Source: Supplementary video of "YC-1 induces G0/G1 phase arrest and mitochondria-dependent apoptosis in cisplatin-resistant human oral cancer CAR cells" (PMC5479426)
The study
The authors treat CAR cells, a cisplatin-resistant line derived from the human tongue squamous cell carcinoma line CAL 27, with the synthetic compound YC-1, and examine viability, proliferation, cell cycle and cell death. CAR cells are routinely kept in medium with 80 µM cisplatin unless otherwise indicated.

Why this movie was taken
It is the live-imaging companion to the cell confluence measurements. Two fields are shown side by side: left, untreated control; right, 100 µM YC-1. The images are greyscale transmitted-light views without any fluorescent marker, taken in an IncuCyte Kinetic Live Cell Imaging System. For the confluence assay, cells were plated in 96-well plates. The stated interval is 2 h, for up to 48 h; the printed clock runs from day 0, 0:00 to day 2, 0:00. Each field is 1.58 x 1.19 mm; scale bar 300 µm. The green text below the panels is the caption.

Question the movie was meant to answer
How do cell confluence and cell appearance change over two days with and without YC-1?

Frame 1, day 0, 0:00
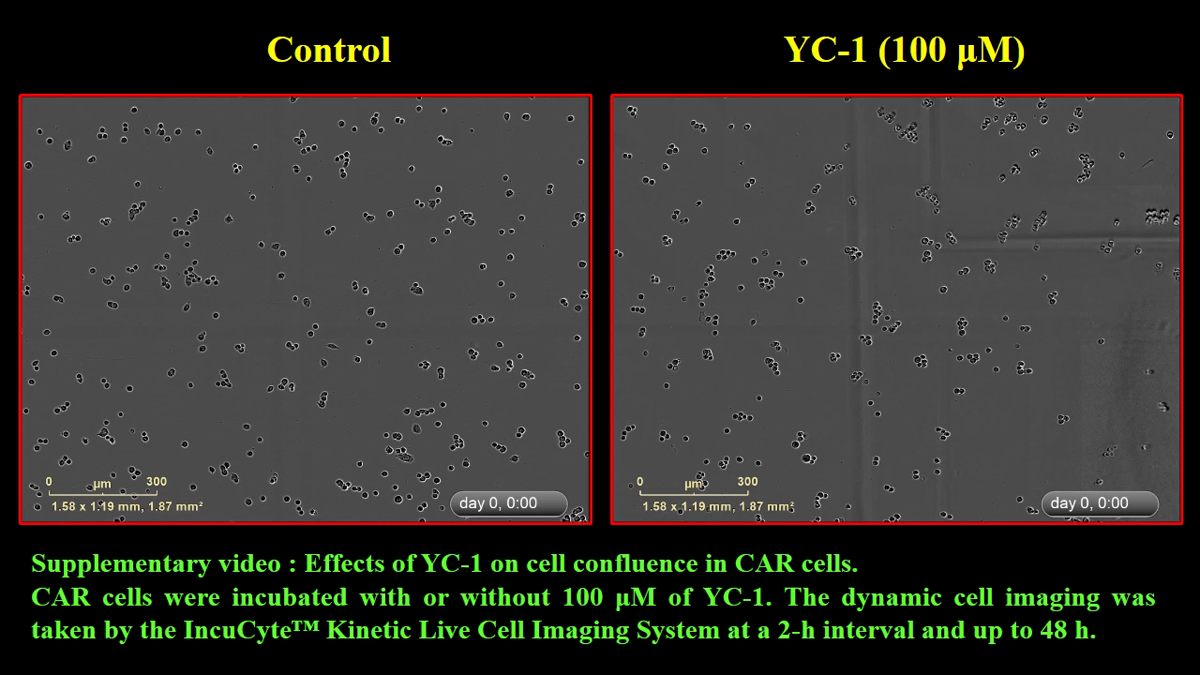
CAR cells are squamous carcinoma cells of epithelial origin. Cells of this kind normally settle onto plastic, grip it through integrin adhesions, flatten as actin pushes out lamellipodia, and divide into colonies held together by cadherin junctions. Confluence, the share of the surface covered, therefore combines attachment, spreading, division and loss of cells, so it cannot by itself separate arrested growth from death. These cells were selected to survive cisplatin. The experiment asks whether YC-1 can still stop them; in other work this compound stimulates soluble guanylate cyclase and suppresses HIF-1α, though at 100 µM other targets are plausible.

At time zero both populations are sparse and mostly unspread. Nearly all cells are compact, sharply outlined spheres, alone or in small clumps, covering only a few percent of the surface; a handful in the control look slightly elongated. Such rounding across both fields probably reflects recent plating, before firm adhesion, rather than a response to YC-1. The clumps, somewhat more prominent in the treated field, probably come from incomplete dissociation or settling, since colonies would have had little time to grow. Repeated cell outlines near that field's upper right edge look like a stitching or movement effect, so its starting cell number is uncertain.

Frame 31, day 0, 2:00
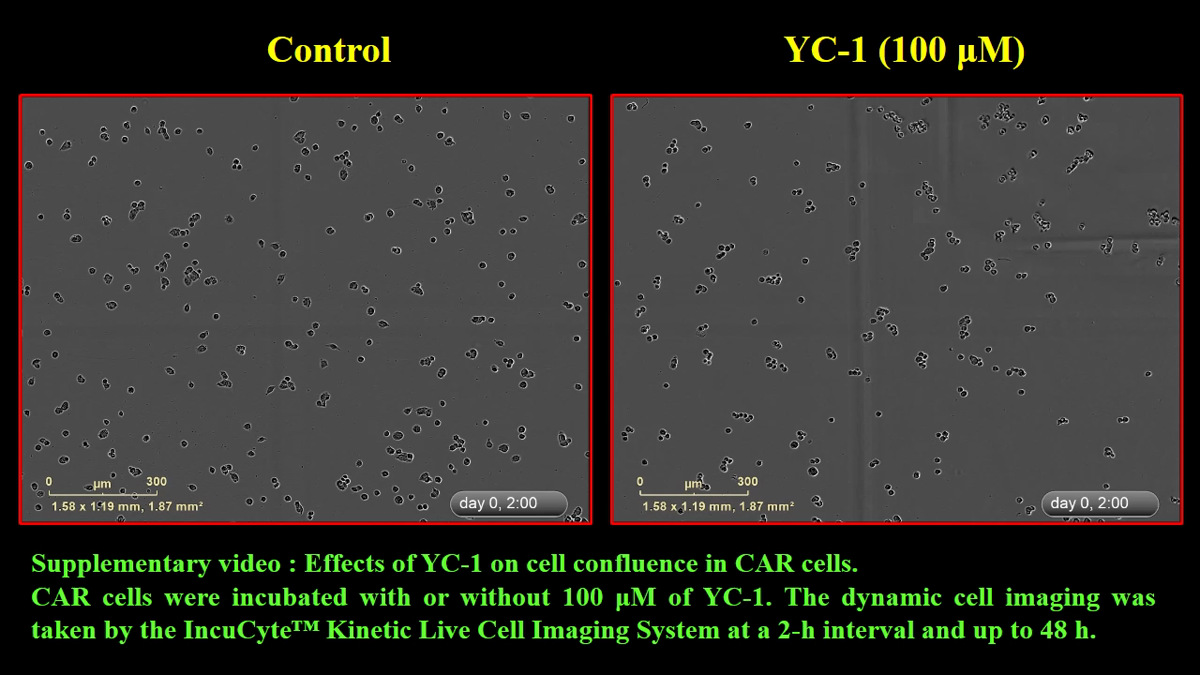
CAR cells are only starting to settle and spread, and two hours have not yet separated the two populations convincingly. Most cells remain compact and round, but a few in each field have broadened. Some control cells are now larger and less regular, and in several YC-1-treated clumps one cell looks wider and flatter than its round neighbours. Integrin contacts and actin-driven protrusion probably underlie this, so YC-1 has not visibly blocked the first step of spreading in every cell.

Many single cells stay close to their starting positions, suggesting at least weak attachment, but YC-1-treated clumps are already reorganising: loose chains and separate neighbours bunch into tighter clusters, while a few clusters open into rows. Cell–cell contacts drawing weakly attached neighbours together, or drift before firm adhesion, could each explain that. Covered area has barely changed, and neither clear division nor widespread death is evident. The repeated outlines near the treated field's edge now resolve better into a real clump, supporting the earlier suspicion of an imaging effect.

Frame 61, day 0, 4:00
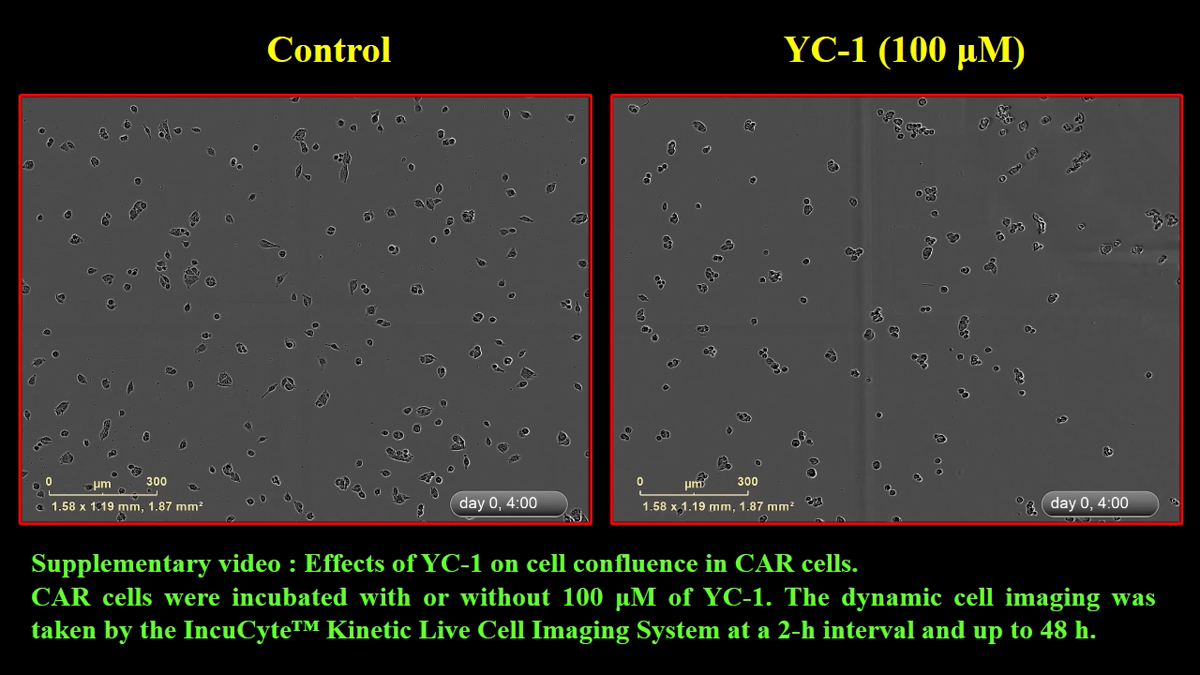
Attachment is giving way to active spreading, and the control cells are now moving ahead. More of them have become angular or drawn out with pointed ends, and some neighbours form flatter, irregular islands. Actin-driven protrusion pulling against new integrin adhesions probably produces these shapes.

YC-1-treated cells are changing too, but mostly within their clumps. Several groups of distinct spheres have become broader, smoother-edged bodies, a few isolated cells have widened, and one small clump has put out a pointed extension. Cadherin contacts may be drawing neighbours together while the cells flatten, although overlap could also hide their boundaries. Adhesion and shape change therefore still operate under the compound, while single cells more often stay round than in the control.

That lag could reflect slowed spreading, but the treated field also began more clumped, so a drug effect is not yet established. Neither field shows clear division or widespread death, so the control's small gain in coverage probably comes from spreading; the treated cells have gained none, as expected if cells that widen are offset by clumps that draw together.

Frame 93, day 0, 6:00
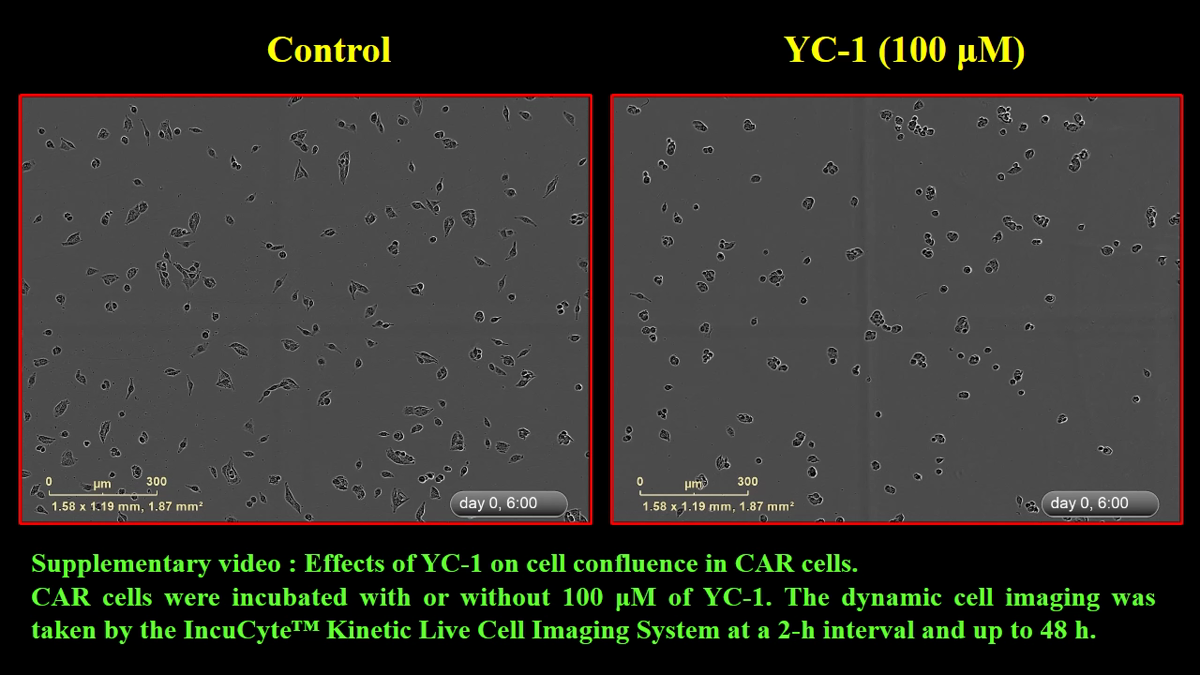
The populations now differ in how firmly their cells engage the surface. Many control cells have become spindle-shaped or polygonal, including isolated ones, as actin-driven protrusion and integrin adhesion probably stretch them out. YC-1-treated single cells mostly remain small and round. Comparing only isolated cells weakens the earlier idea that clumping alone explains the lag, and makes impaired spreading under YC-1 more likely, though a single field per condition cannot settle it.

Treated cells are not inert. Some loose groups have drawn into compact, lobed bodies, one pair has become a single oval outline, and a few cells have flattened or become wedge-shaped. The clump that had put out a pointed extension is now broader and blunter, so that protrusion did not persist. Cell–cell cohesion may be outcompeting attachment to the plastic, perhaps through altered actin or adhesion signalling.

Without clear division or widespread death, the control's gain in coverage still comes mainly from spreading.

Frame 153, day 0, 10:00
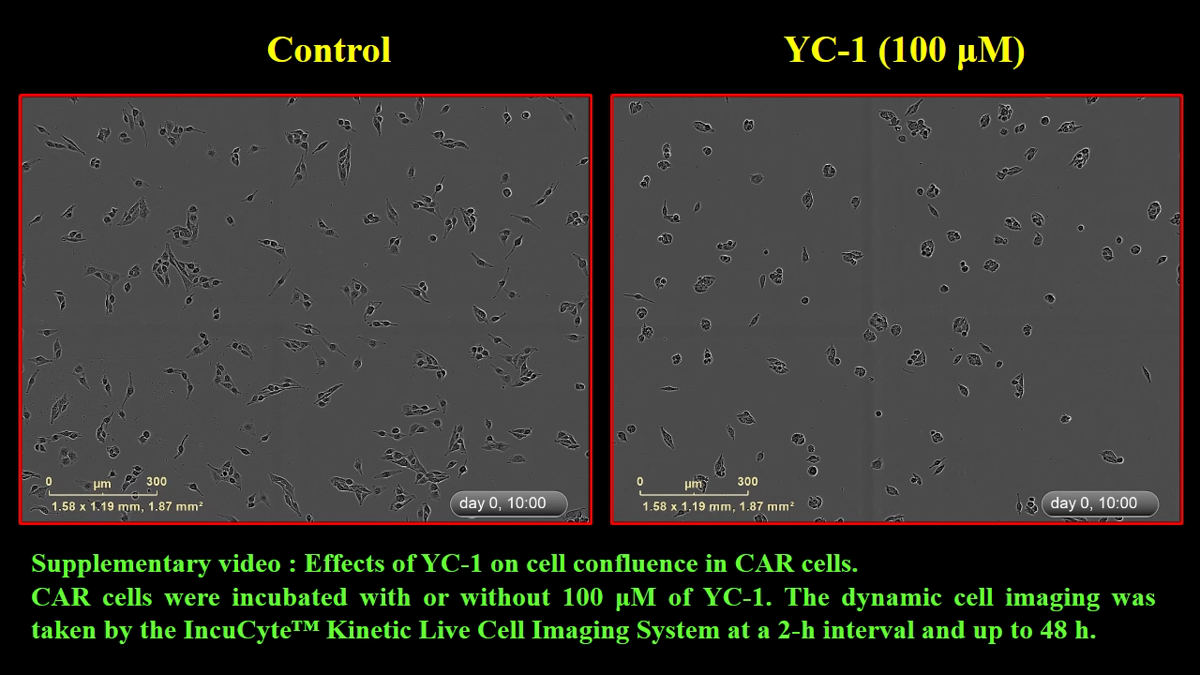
YC-1-treated cells are now starting to spread, so the compound appears to slow or limit spreading rather than abolish it. Several isolated treated cells that were small or oval have stretched into tapered spindles over these four hours, and one clump has a cell elongating from its edge. Integrin adhesion and actin-driven protrusion must therefore still work in some cells. This tempers the earlier view that adhesion is broadly impaired. Most treated groups nevertheless stay compact, and two neighbouring clumps have merged into one lobed body, consistent with cohesion restraining their outward spread. Their covered area rises only by about a tenth, while the control's rises by more than a quarter, so the gap still widens.

Control cells have moved on to migration and contact. Many carry long, thin processes, probably leading protrusions or trailing tails, and nearby cells have gathered into loose, angular islands and chains, where cadherin junctions may be forming. Their coverage grows mainly through spreading. A few round, bright-edged cells in both fields could be entering mitosis or weakly attached; neither division nor widespread death is clear.

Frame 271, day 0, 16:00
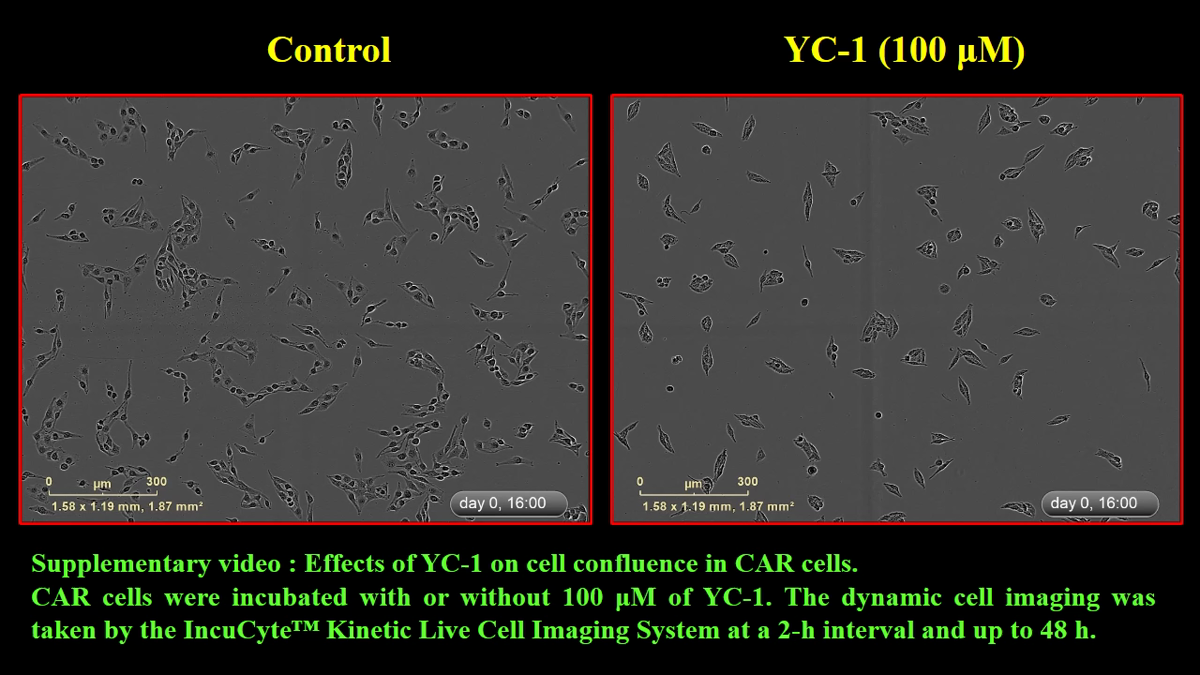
YC-1-treated cells have now largely overcome their spreading delay, most visibly between 12:00 and 14:00, when many round cells and lobed clumps flattened into spindles, triangles and angular islands. Integrin adhesion and actin-driven protrusion are therefore working in most treated cells, so the earlier idea that cohesion outcompetes attachment fits only the few clumps still rounded. Slower adhesion signalling, gradual adaptation to the compound, or a later start after plating could each explain the lag.

What now separates the populations is linking up and possibly cell number. Control cells have migrated and joined into long chains, arcs and larger islands, probably held by cadherin contacts, while treated groups mostly spread near where they settled and stay scattered, though sparser cells also meet less often. In the control, a bright, rounded cell at the end of a long process at 14:00 gives way to adjoining small cells by 16:00, suggesting division. No comparable division is clear under YC-1, nor is widespread death.

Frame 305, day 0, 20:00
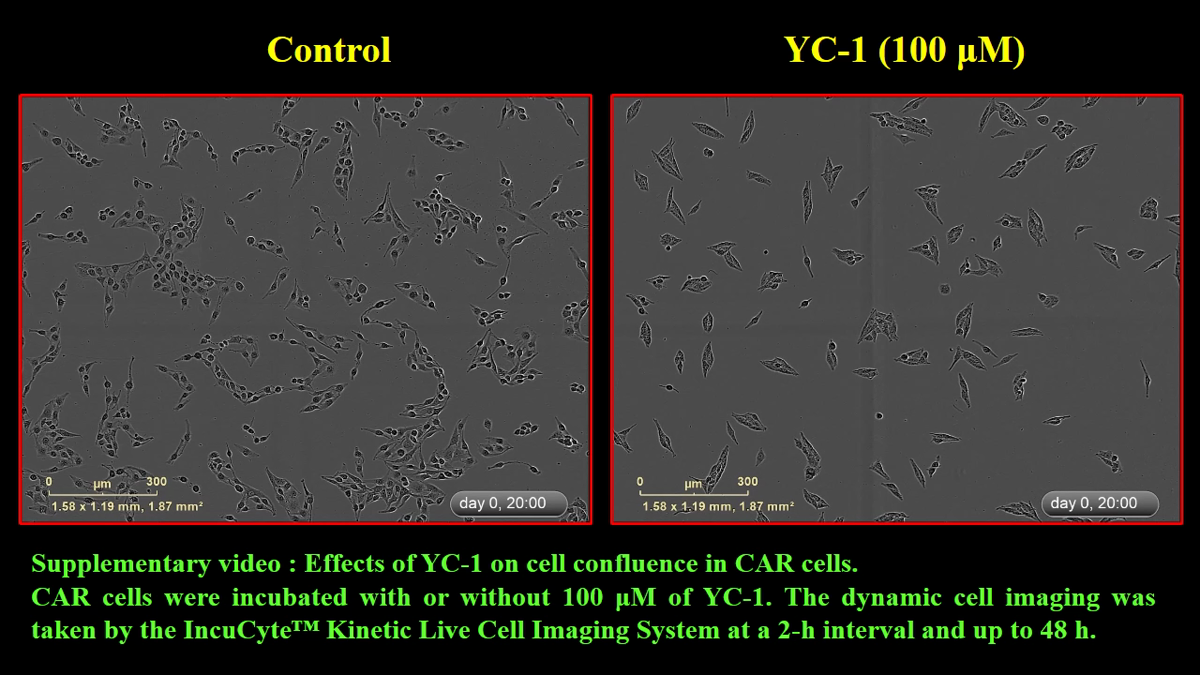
Proliferation now adds to the control's gain in coverage, on top of spreading. An isolated spindle-shaped control cell low in the field has rounded up by 18:00 and is replaced by two small adjoining cells at 20:00, the sequence expected as a cell loosens its adhesions for mitosis, divides and lets its daughters respread. A second spindle nearby also rounds by 18:00 and by 20:00 is two cell bodies joined by a long thin bridge. Islands look more populated, and a short chain has joined a nearby arc, probably through migration and cadherin contacts.

YC-1-treated cells still adhere and change shape: some groups have lengthened into spindles or opened into triangles, while a few near the lower right have drawn in and rounded. A small group near the right edge breaks into bright spheres at 18:00 and is flat again by 20:00, so rounding here is transient; a division is possible. Most groups stay near their earlier positions, with no net expansion in number. Flattened but sparse cells now point more to restricted proliferation and motility than to failed attachment. Cell-cycle arrest is plausible, but the lower density and delayed spreading also matter; widespread death is not evident.

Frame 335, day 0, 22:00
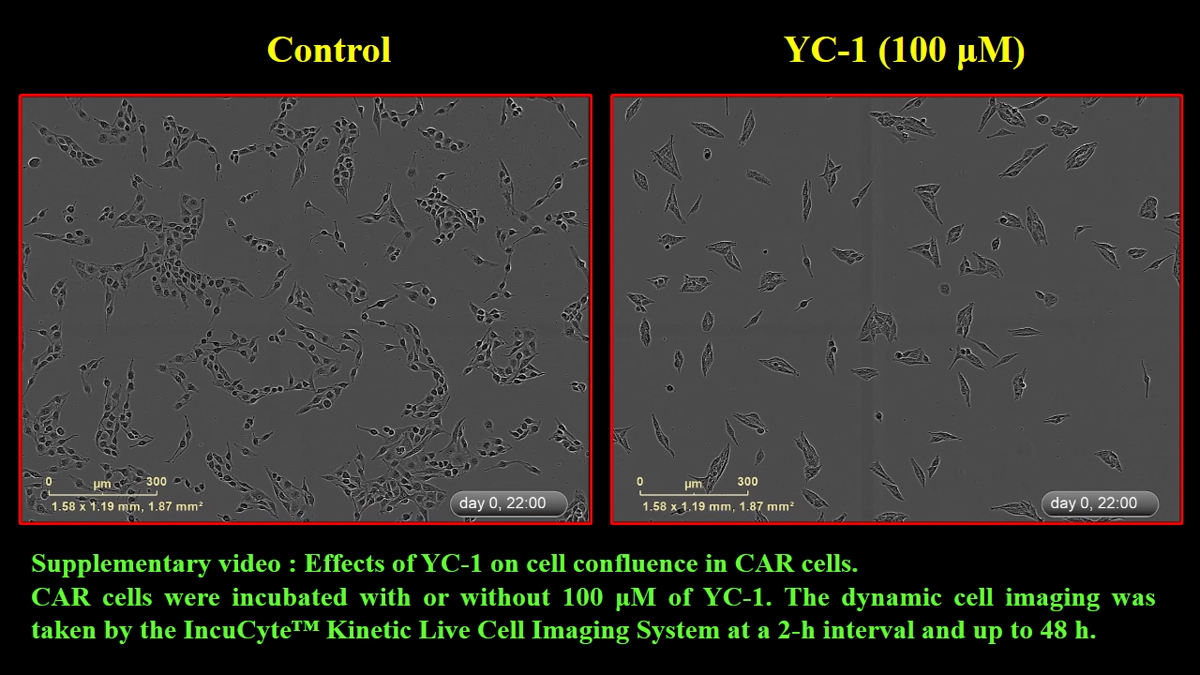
Control cells are cycling and reorganising together. In one small island, a rounded cell at the edge has been replaced by two small adjoining cells, probably a division. Elsewhere in the control, a tight pair near the central arc has opened into flattened, pointed cells, consistent with daughters rebuilding adhesions. Spindle or flat cells at two other island edges have become round with bright margins, probably entering mitosis, although weakened attachment could look similar. One cell in a dense lower island now looks lumpy; it could be dividing or blebbing.

Migration and cohesion continue too: separate spindle cells have linked one side of the central arc, probably through cadherin contacts.

YC-1-treated groups barely move and keep their tapered or angular outlines, but a few of their cells round. On a narrow group left of centre, the single large sphere of 20:00 is now two adjoining spheres, and a close pair has appeared on an island right of centre. Division is therefore possible under the compound, although two neighbours rounding separately could look the same. The groups remain attached and flattened, which favours slowed proliferation and motility over cell loss, but images cannot identify a cell-cycle block.

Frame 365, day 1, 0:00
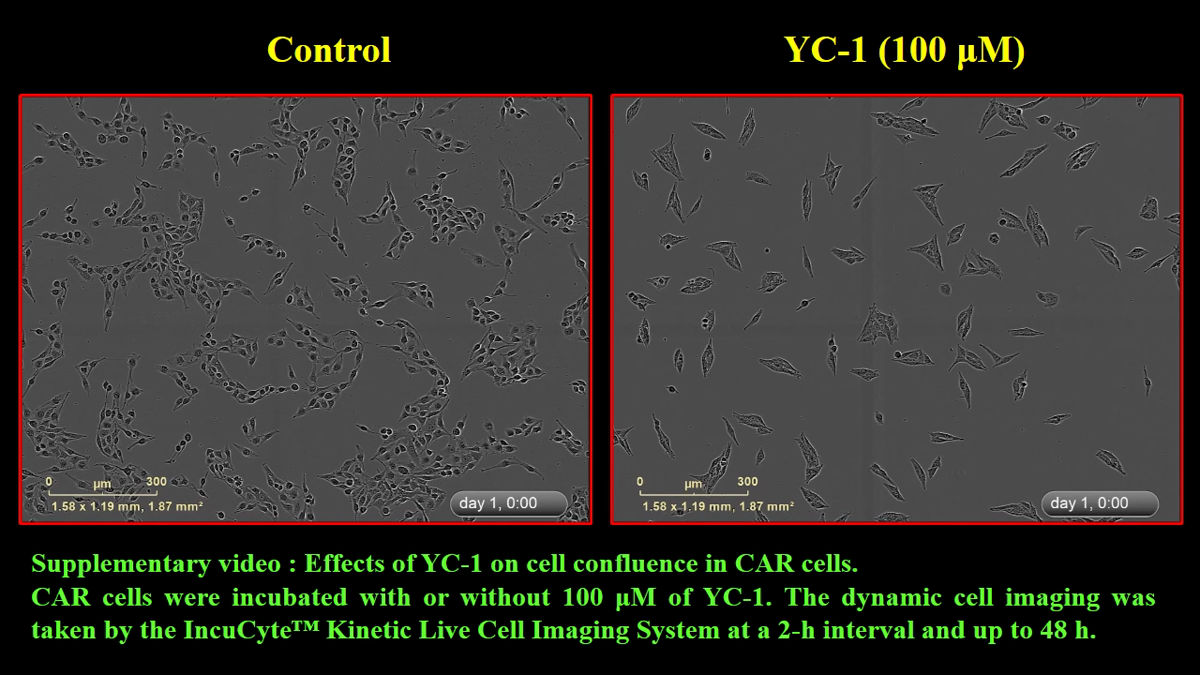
Control cells keep dividing and knitting their colonies together. The two island-edge cells that had rounded up are no longer bright spheres, and small, closely packed cells now occupy their places, as expected if they completed mitosis and the daughters began respreading. The lumpy cell in the dense lower island has likewise given way to ordinary attached neighbours, making division or recovery likelier than death. New bright, rounded cells, including a lumpy one near the chain's lower end, may be next, although blebbing could look similar.

Cohesion and migration continue: cells inside the central arc have spread and linked with it, while the chain's lower end is merging with the dense island, probably through cadherin contacts.

YC-1-treated groups mostly hold their positions and tapered shapes. One tapered body near the left side, which grew out of a small clump rather than a single cell, now carries two bright adjoining spheres beside a part that stays flat. A rounded pair on an attached neighbour is what a fresh division would look like, and two cells retracting together would look similar. The pair on the island right of centre has meanwhile flattened. Occasional division is therefore likely, but without net expansion, restrained proliferation remains the better reading.

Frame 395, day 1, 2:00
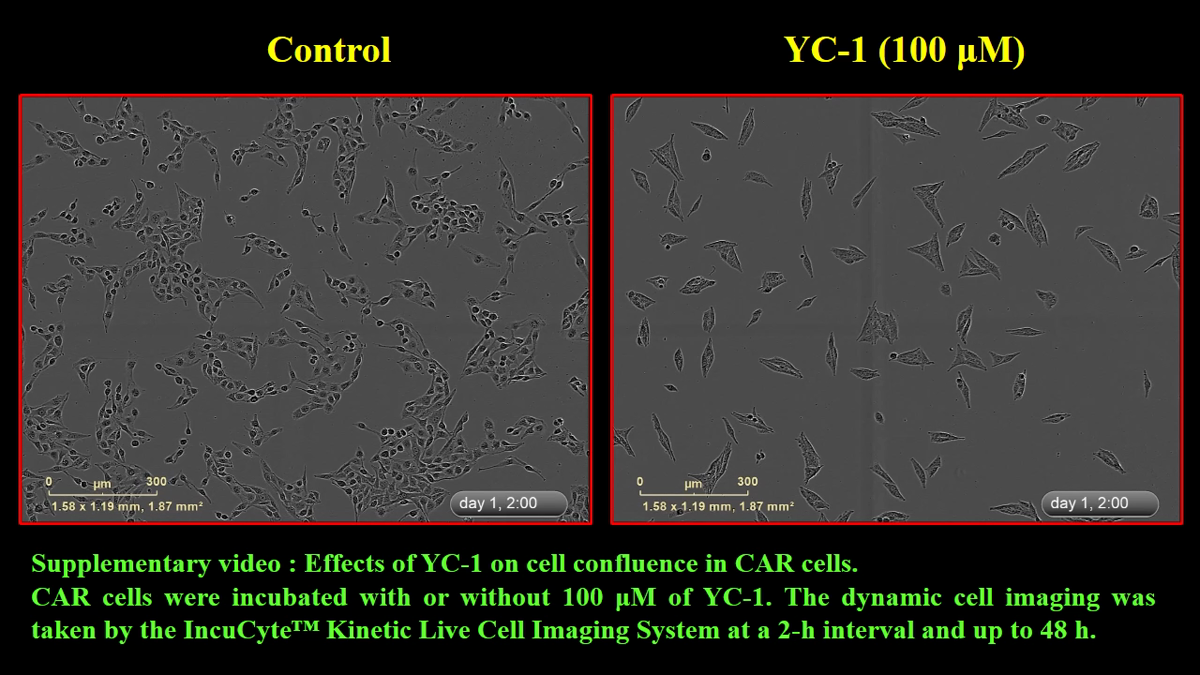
Control cells keep dividing and respreading, so colonies gain both members and area. Beside the dense lower island, a close round pair and a neighbouring rounded cell have become a row of four small round cells, most simply explained by the neighbour's mitosis next to recent daughters. Small round groups now sit within the central arc too, probably newly divided. The lumpy cell at the chain's lower end no longer stands out among attached neighbours, favouring division or recovery over death. One isolated spindle, however, has rounded and become lumpy, so it could be entering mitosis or blebbing.

Several control islands have flattened into broader sheets with pointed edges, probably by actin-driven spreading from cohesive groups.

YC-1-treated groups hold their positions, but several of their cells are probably dividing. The two spheres near the left have flattened back into their group, and new close pairs have appeared on at least three others, including a star-shaped group in the upper field and one at lower left; on a group toward the upper right, a single sphere has become two. Elsewhere, mitotic cells let go of the substrate while gripping their neighbours more strongly (PMC10104879), which would place such spheres on top of attached cells. With little net expansion, slowed rather than absent proliferation fits best.

